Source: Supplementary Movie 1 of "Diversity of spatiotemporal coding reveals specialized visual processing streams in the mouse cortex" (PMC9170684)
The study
The authors image calcium activity in the visual cortex of awake, head-fixed mice shown filtered visual noise, and compare responses in primary visual cortex (V1) and higher visual areas.

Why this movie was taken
It is an example of the mapping used to locate the areas. Thy1-GCaMP6s mouse; the calcium sensor is in cortical excitatory neurons. One-photon widefield imaging through a cranial window over the left hemisphere. Left panel: the stimulus, a 20-degree patch of noise (0.08 cycles/deg, 2 Hz) circling clockwise on an elliptic path, 20 s per cycle, shown to the right eye; axes are azimuth and elevation in degrees (-30 is printed at the top). Right panel: cortical fluorescence change (dF/F), brighter meaning more calcium. White lines are area borders from a fitted template, not named in the frames. A, anterior; L, lateral. Clock 0.25 to 20.00 s, about 0.25 s per frame. Scale bar 1 mm. Whether the movie averages the 20 repetitions is not stated.

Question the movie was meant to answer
Where on the cortex does activity appear, and how does it change, as the patch changes position?

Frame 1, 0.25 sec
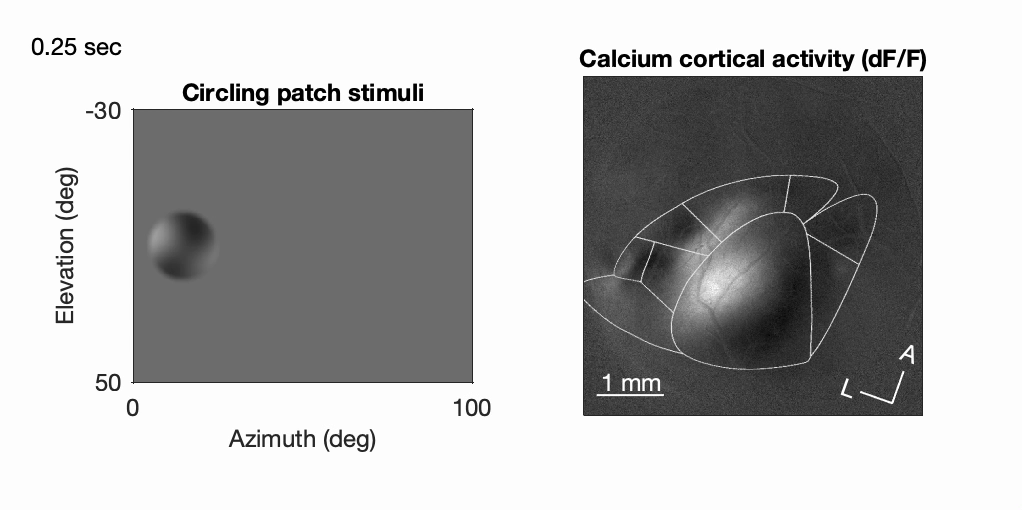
The excitatory neurons of the left visual cortex form orderly maps of the right visual field, which reach them from the retina largely through the thalamus. Neighbouring neurons view neighbouring points, so a small patch should drive a local group in primary visual cortex (V1) and matching groups in the surrounding higher areas. When those neurons spike, calcium enters and GCaMP6s brightens. The sensor lags and outlasts the spiking, and widefield imaging pools cell bodies and neuropil. The circling patch tests how these active groups travel in each area.

The patch now sits near the vertical midline, at about 15 degrees azimuth and mid-elevation. V1, which I take to be the large central territory, is most active toward its lateral border, where other mouse work places the nasal visual field. Activity continues across that border into the adjoining lateral and anterolateral areas (probably LM and RL), as expected if areas meeting there share a nasal representation. Posteromedial V1 and spots within the lateral areas lie below baseline. Because every point is scaled to its own mean over the 20 s cycle, this need only mean that those neurons are in their inactive phase. A response this strong at 0.25 s suggests a cycle already under way, with calcium carried over from earlier patch positions.

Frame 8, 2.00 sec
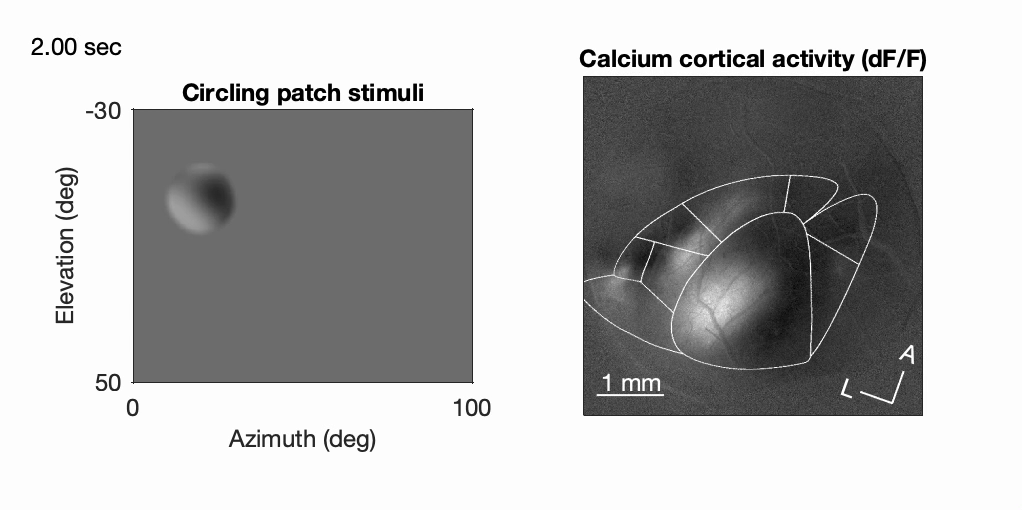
The active group in V1 is being handed on to neighbouring neurons as the patch climbs. Over 1.75 s the patch rises about 13 degrees and shifts about 5 degrees temporally, and V1's calcium peak moves roughly 0.4 mm posteriorly while anterior V1 falls to or below baseline. In other mouse work posterior V1 represents the upper field, so this fits if the -30 end of the axis is up in space. The smooth glide probably reflects overlapping receptive fields, with fresh spiking at the leading edge and calcium clearing behind it.

The lateral areas redistribute rather than copy V1's shift. The anterolateral area (probably RL) dims, while activity strengthens around the border of the next two areas back (probably AL and LM) and in a far-lateral focus near probable LI and POR. RL is known to favour the lower field and POR the upper, which could explain the exchange. Continuous movement in V1 also supports the earlier view that the cycle was already under way.

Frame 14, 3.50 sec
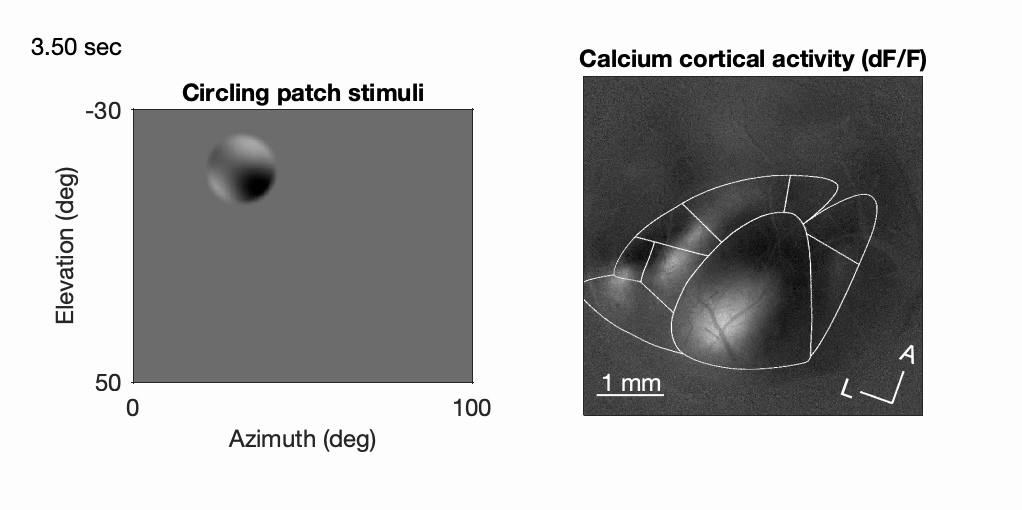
V1 and its lateral neighbours now hand activity away from the border they share, as mirror-image maps should. The patch moves about 12 degrees temporally while rising another 8, so it leaves the nasal field that both sides of that border probably represent. V1's calcium peak slips roughly 0.3 mm, about equally posteriorly and medially, as expected if elevation and azimuth change together, and its anterolateral flank dims. The response across probable LM and AL moves the other way, laterally, and narrows into a streak set off from V1 by a darker gap, where the two had merged at 2.00 s. Receptive fields along the border are probably losing their drive as GCaMP6s signal decays there, though surround suppression could deepen the gap.

Probable RL keeps fading, while the far-lateral focus near probable LI and POR persists and brightens a little, which still fits their lower- and upper-field biases. V1's medial step of about 0.2 mm for 12 degrees is near 0.016 mm per degree, within the 0.01 to 0.03 mm per degree reported along azimuth in mouse V1 (PMC8242089), so the map need not be lagging the patch by much here.

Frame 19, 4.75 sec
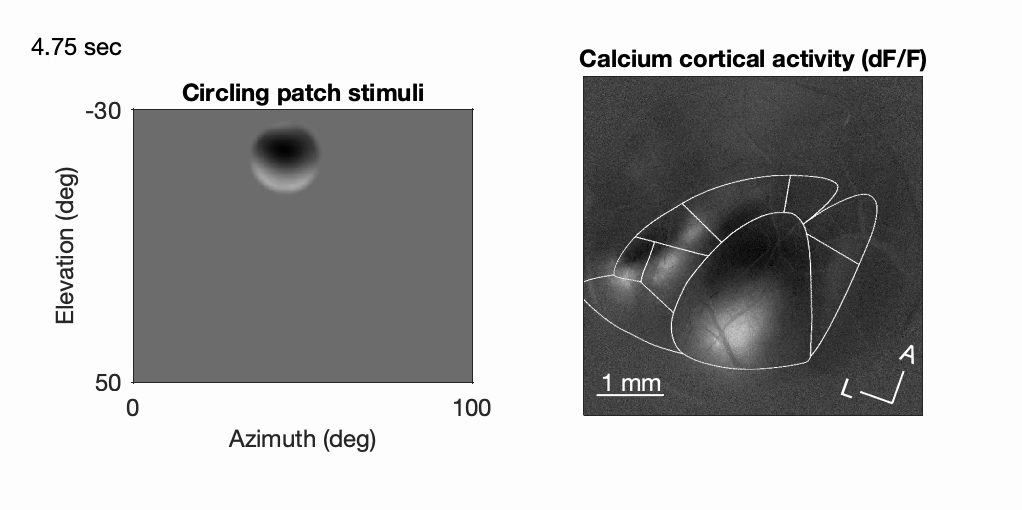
V1 now passes activity mainly along its azimuth axis. The patch sweeps about 13 degrees temporally but rises only about 3, and V1's calcium peak moves roughly 0.2 to 0.25 mm, almost straight medially, as its lateral flank dims. This fits the nasal-lateral, temporal-medial map reported in other mouse work.

The lateral response resolves into two foci, one on each side of the probable LM-AL border. LM's focus moves laterally while V1's moves medially, so the two maps run in opposite directions along azimuth. Each area probably holds its own image of the patch, with the gap emerging as drive to their shared border falls. The far-lateral focus near probable LI and POR sharpens and brightens, consistent with an upper-field bias.

Anterior V1 and adjoining probable RL sink further below baseline. They are now far round the cycle from their own active phase, and the baseline is each point's cycle mean, so no suppression is needed to explain this, though none is excluded.

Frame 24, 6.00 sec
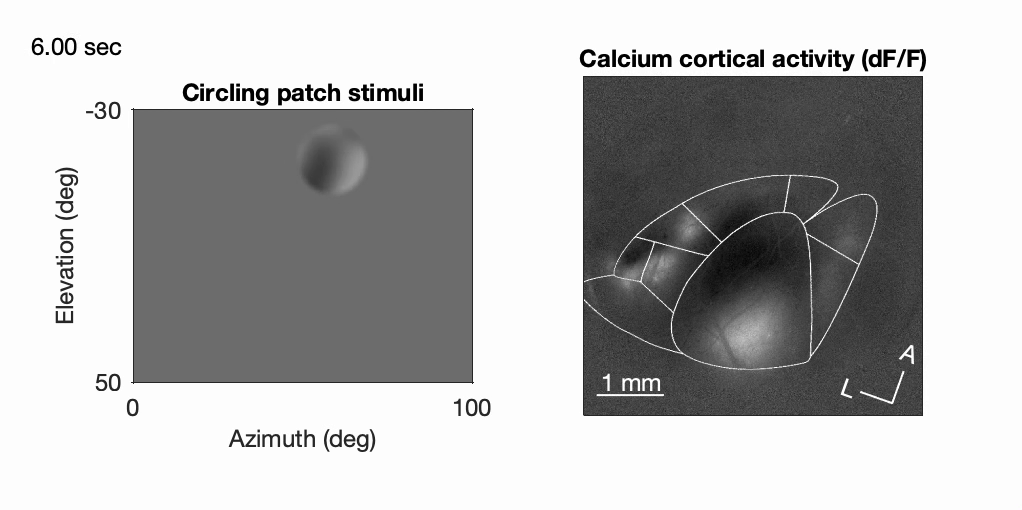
Activity now reaches the higher areas medial to V1, as the patch crosses the top of its path and moves about 14 degrees temporally at almost constant elevation. A faint focus grows steadily in the anterior medial area (probably AM), with a weaker rise behind it in probable PM. Other mouse work places the temporal field mainly in medial areas, but assigns PM the lower temporal field and AM the lower field at only 10 to 30 degrees azimuth (PMC5218535). Response to a high, temporal patch therefore fits PM only partly and AM poorly. Their weak signal could reflect partial overlap with receptive fields or a poor match to this slow, coarse noise. Probable area A brightens too, without a focus, so part of the rise may be a wider change such as arousal.

V1's peak glides roughly 0.2 mm, almost straight medially, again following azimuth. Probable AL and LM pull further apart as AL's focus becomes compact and recedes from their shared border, supporting separate images of the patch.

The far-lateral focus near probable LI and POR dims although elevation has barely changed. An upper-field bias therefore cannot be the whole explanation; these neurons probably prefer more nasal positions too.

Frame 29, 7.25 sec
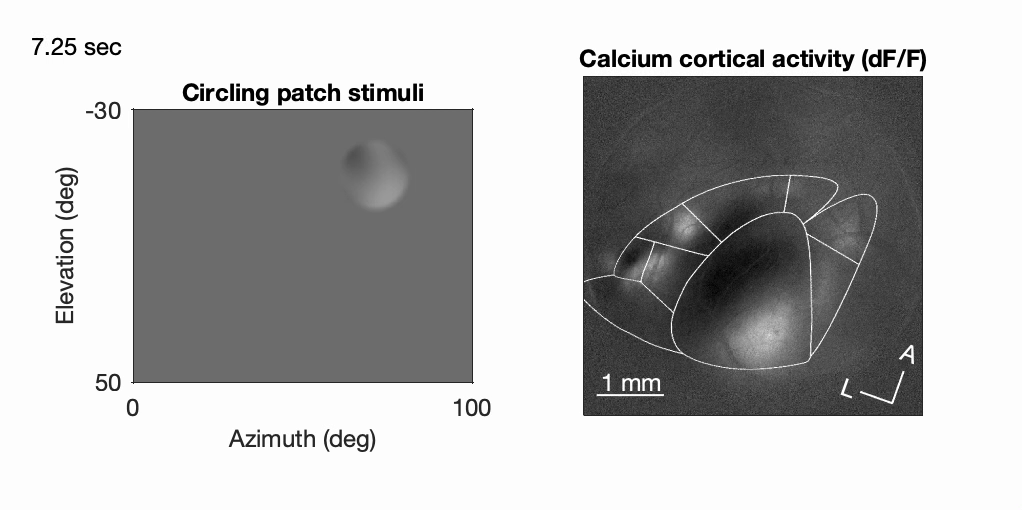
Activity in the higher areas medial to V1 strengthens as the patch moves about 12 degrees farther temporally and begins to descend, by about 5 degrees. Probable AM's focus brightens and broadens, and probable PM's weak rise becomes a band beside V1. Both gain much more than cortex outside the visual areas, although probable area A brightens too. The patch is probably entering their coverage, and sensor build-up from continuing drive could add to it.

V1's peak glides another 0.2 to 0.3 mm, mostly medially, and its active zone spreads anteriorly along the medial border. That slight anterior turn fits the start of the descent. Probable LM does not fade but slides its focus about 0.2 mm laterally, to the LI border. From the other side, probable LI's part of the far-lateral focus moves toward the same border while POR dims. Two images converging there suggest a map reversal between LM and LI at a shared temporal representation. Probable AL's focus brightens.

V1's below-baseline zone also moves, deepening along the lateral flank as the anterior tip recovers slightly. It stays on the far side of the map from the active group, as a cycle-mean baseline alone would produce.

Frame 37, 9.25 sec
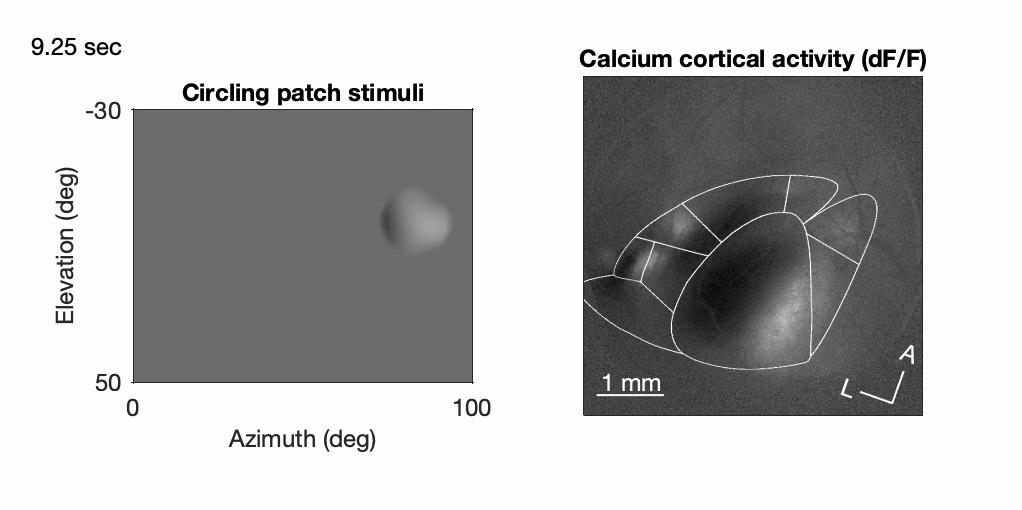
V1 now turns its activity anteriorly as well as medially, because the patch has begun to descend in earnest: it drops about 13 degrees while moving 12 degrees farther temporally. V1's peak glides roughly 0.4 mm, more anteriorly than medially, and its active zone stretches into a dimmer strip along the medial border. Fresh drive ahead and decaying GCaMP6s signal behind probably lengthen it. The strip now abuts probable PM's faint band, as expected if the two areas share a temporal representation there.

The merged focus at the probable LM-LI border dims somewhat and narrows into a streak along that border, as LM's side falls faster than LI's. It stays there while the patch is far temporal, which supports a map reversal at a shared temporal border. Probable AL dims. Probable AM's focus weakens slightly, so a temporal bias alone does not explain its response.

V1's trough spreads posterolaterally, into cortex that was most active near the start of the movie and is now farthest from the active group. A cycle-mean baseline accounts for that without requiring suppression or a blood-flow signal.

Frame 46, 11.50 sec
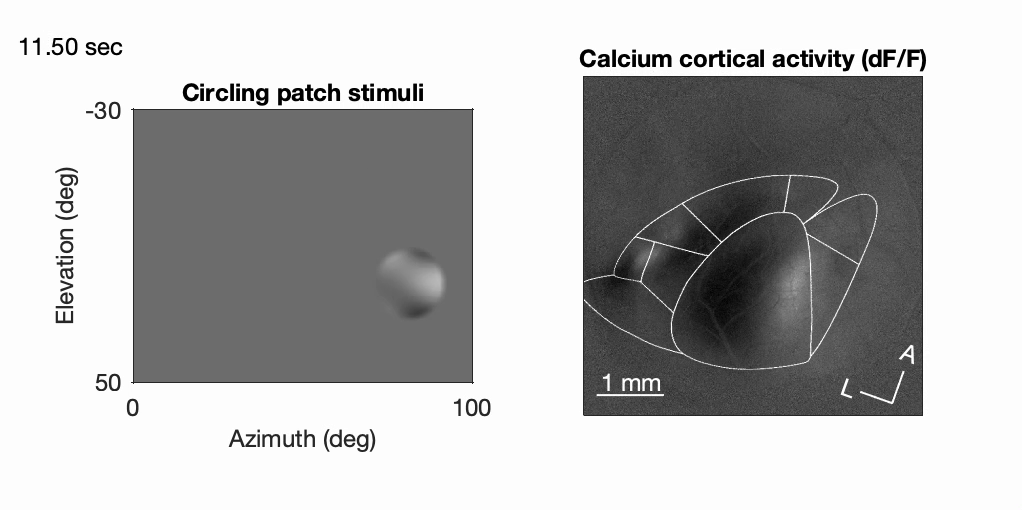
V1 now passes activity along its elevation axis. The patch reaches its temporal extreme near 10 s and barely changes azimuth, but drops about 18 degrees. V1's calcium peak travels roughly 0.5 mm, almost straight anteriorly beside its medial border, while posterior V1 dims. This reverses the posterior shift at 2.00 s and strongly supports an upper-posterior, lower-anterior map, with -30 up in space. The peak itself weakens by about a third, so this part of the field drives V1 less.

Probable AL fades to a faint smear although azimuth is almost unchanged, so its drive probably depends on elevation too. Probable AM and PM also dim, but by about as much as anterior cortex outside the visual areas, so arousal or blood flow may account for much of their loss. The LM-LI focus dims and slides about 0.1 mm anteriorly along the border between them, toward AL, as expected if the descent is mapped along that border.

V1's trough occupies the lateral half, opposite the active strip, as its cycle-mean baseline would predict. Vessels stand out within it, which makes some blood-flow contribution plausible.

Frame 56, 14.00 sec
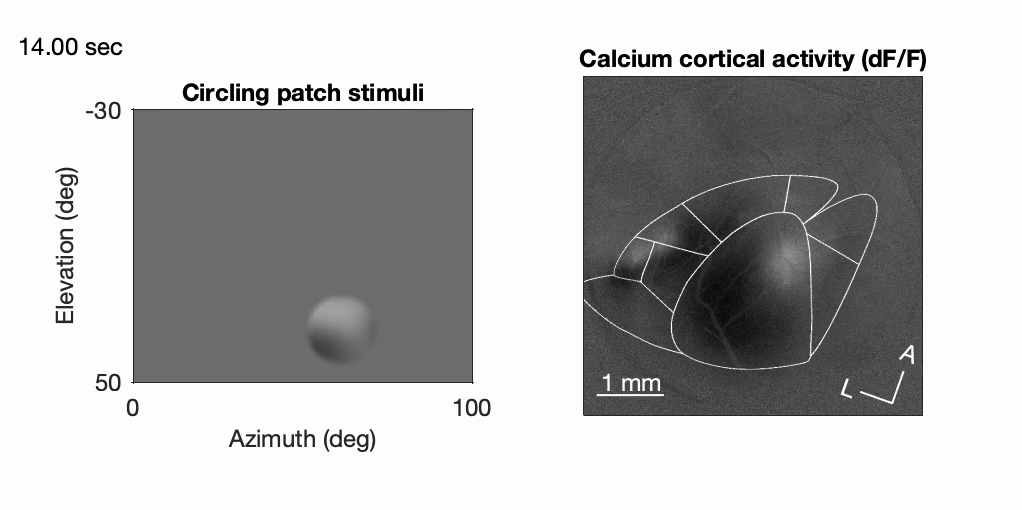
V1 now brings its activity around the front of the map, as the patch turns back nasally by about 20 degrees and sinks another 13. V1's calcium peak moves roughly 0.5 mm, mainly anteriorly with a smaller lateral component, and the strip along the medial border condenses into a rounder anterior focus. The lateral turn reverses the medial travel of the patch's outward sweep, supporting the nasal-lateral map. Its modest size probably reflects GCaMP6s lag and lower magnification of the temporal field.

Probable AL regains a clear focus after nearly fading at 11.50 s, now in its posterolateral corner, where it meets LM and LI. Since the patch is lower still, loss of elevation alone cannot explain that fading; weak coverage of the far temporal field is likelier, in line with AL's reported nasal bias (PMC5218535). The LM-LI focus shifts about 0.15 mm laterally into LI, as expected if LI holds its own map. Probable AM stays weak, and PM sinks until only a faint glow remains beside V1.

V1's trough deepens posteromedially as the active group moves on to the front of the map. Each point is measured against its own cycle mean, so loss of activity alone can produce this.

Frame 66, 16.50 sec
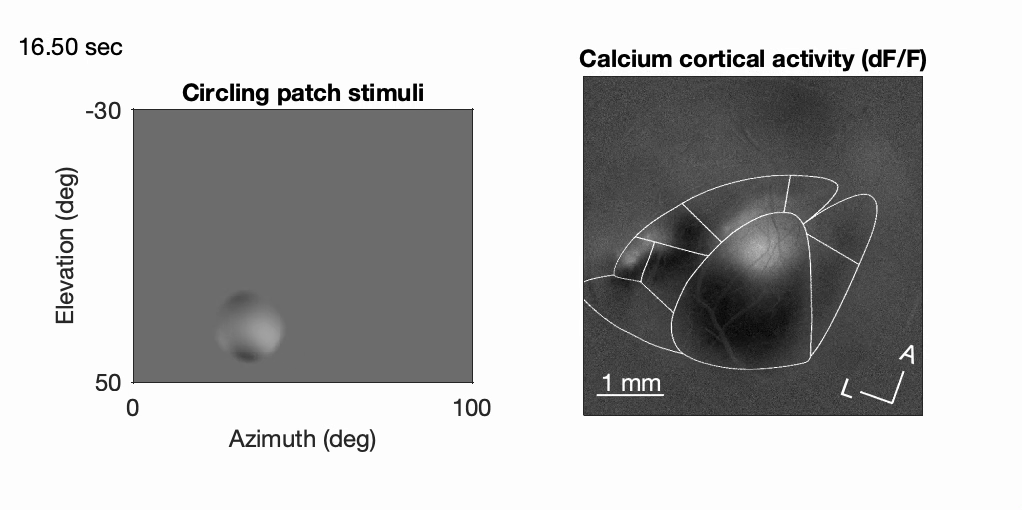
V1 now hands its activity laterally across the lower-field part of its map. The patch moves about 27 degrees nasally while passing the bottom of its path at almost constant elevation, and V1's calcium peak travels roughly 0.5 mm, almost straight laterally. That reverses the sweep across the top and supports lag as a reason for the modest lateral turn at 14.00 s. V1's response also broadens and brightens although the patch has not slowed, perhaps because this part of the field engages more cortex.

Probable RL rejoins the response: a faint glow beside anterior V1 grows into a band that extends laterally along their border. This fits RL's reported lower-field bias and a shared nasal representation there. Probable LI's focus sharpens and moves laterally. Probable AL's focus slides about 0.2 mm laterally to the LI border, where the two nearly join, while the rest of AL dims. As V1's activity moves laterally too, AL and LI appear to run in the same direction as V1 here.

V1's trough moves posteromedially, keeping to the far side of the map from the activity. A dark patch developing in cortex anterior to the visual areas may reflect behavioural state or blood flow.

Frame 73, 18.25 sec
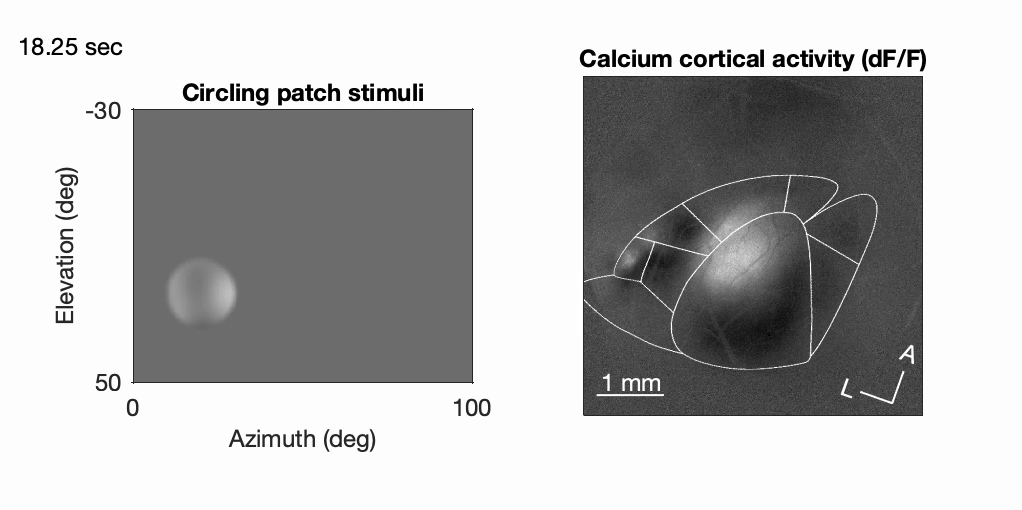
V1 and probable RL now bring their activity together along the border they share, as mirror-image maps meeting at a nasal representation should. The patch moves about 15 degrees nasally and begins to climb, by about 9 degrees. V1's calcium peak glides roughly 0.4 mm, about equally laterally and posteriorly, as expected if azimuth and elevation change together. RL's band brightens and spreads along the border toward probable AL and LM until it nearly merges with V1's response, although scattered light could help fill the gap.

V1's response broadens and brightens, mostly over the last second. More cortex may serve the nasal field: magnification in mouse V1 is reported to rise two- to threefold near the vertical meridian (PMC8242089). Overlapping sensor decay could also enlarge it. The pattern is approaching that at 0.25 s, as expected of a repeating cycle.

Probable LI's focus holds its place and brightens slightly, while most of probable AL and LM remains below baseline away from V1. V1's trough lifts along the lateral flank as activity arrives and stays posteromedial, opposite the active group.

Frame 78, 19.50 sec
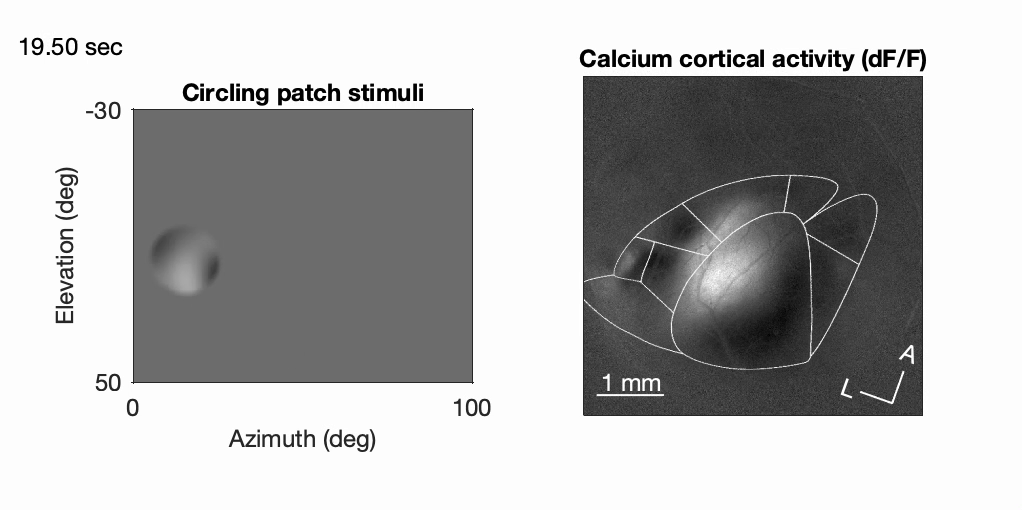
V1 now shifts its activity back along its elevation axis, closing the loop around its map. The patch climbs about 9 degrees but moves only about 5 nasally, and V1's calcium peak glides roughly 0.3 mm, mostly posteriorly. V1's trough lifts posterolaterally as activity approaches and stays deep posteromedially.

Probable AL and LM rejoin the response, but only beside V1: their adjoining strips brighten while dark patches persist farther laterally. This split within each area supports a nasal representation at the shared border, with neurons viewing more temporal positions in their inactive phase, although scattered light from V1 could contribute. Probable RL dims anteriorly as the patch leaves the lower field, and probable LI's focus now fades.

The pattern closely resembles that at 0.25 s, with the patch almost back at the same position. If the movie averages repeated cycles, that return is expected and adds little independent evidence. The dark patch in cortex anterior to the visual areas loses its outline, mainly because the cortex around it darkens as well, so a widespread change such as arousal or blood flow is a likely contributor.

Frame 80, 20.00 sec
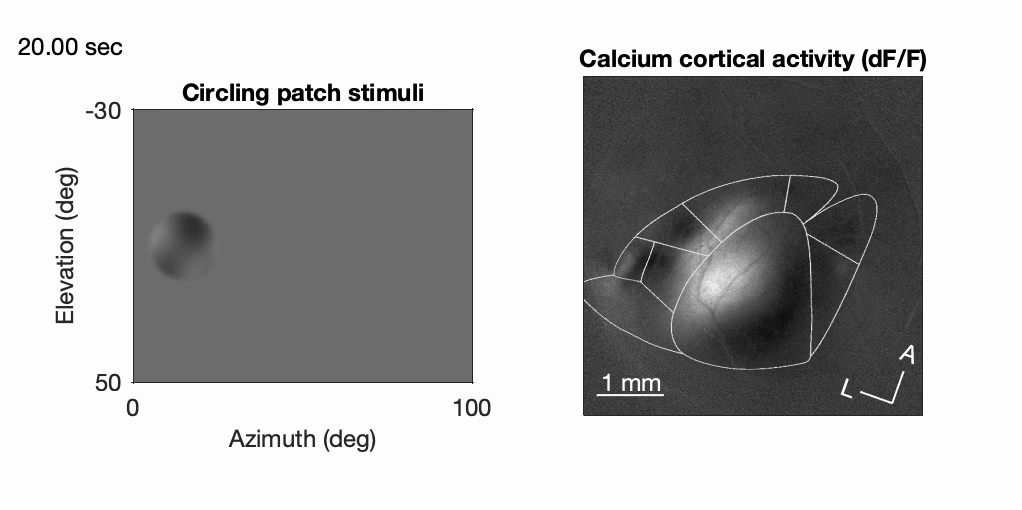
V1 carries its activity a little farther posteriorly along the elevation axis, completing one circuit of its map. The patch climbs about 4 degrees with almost no change in azimuth, and V1's calcium peak glides roughly 0.1 mm, mostly posteriorly, while its anterior flank dims. This short step continues the upper-posterior arrangement. Probable RL fades further as the lower field loses drive, and probable LI's small focus weakens. Lateral LM and medial LI stay below baseline while LM beside V1 stays active.

Over the cycle, V1's active group circled from lateral to posterior, medial and anterior cortex. Probable LM's image ran the other way, from its V1 border laterally to LI, then along that border toward AL, whereas AL's and LI's images turned in V1's direction. Neighbouring areas therefore hold mirror-image maps, in line with the opposite field signs reported for LM and for LI and AL (PMC5218535). Medial areas responded over a more limited part of the path.

Because the patch circles in only one direction, sensor lag cannot be fully separated from true map position. Reported Thy1-GCaMP6s half-decays of about 0.4 to 0.5 s (PMC4177405) correspond to only about 5 degrees of patch travel; a reversed cycle would measure the lag directly.

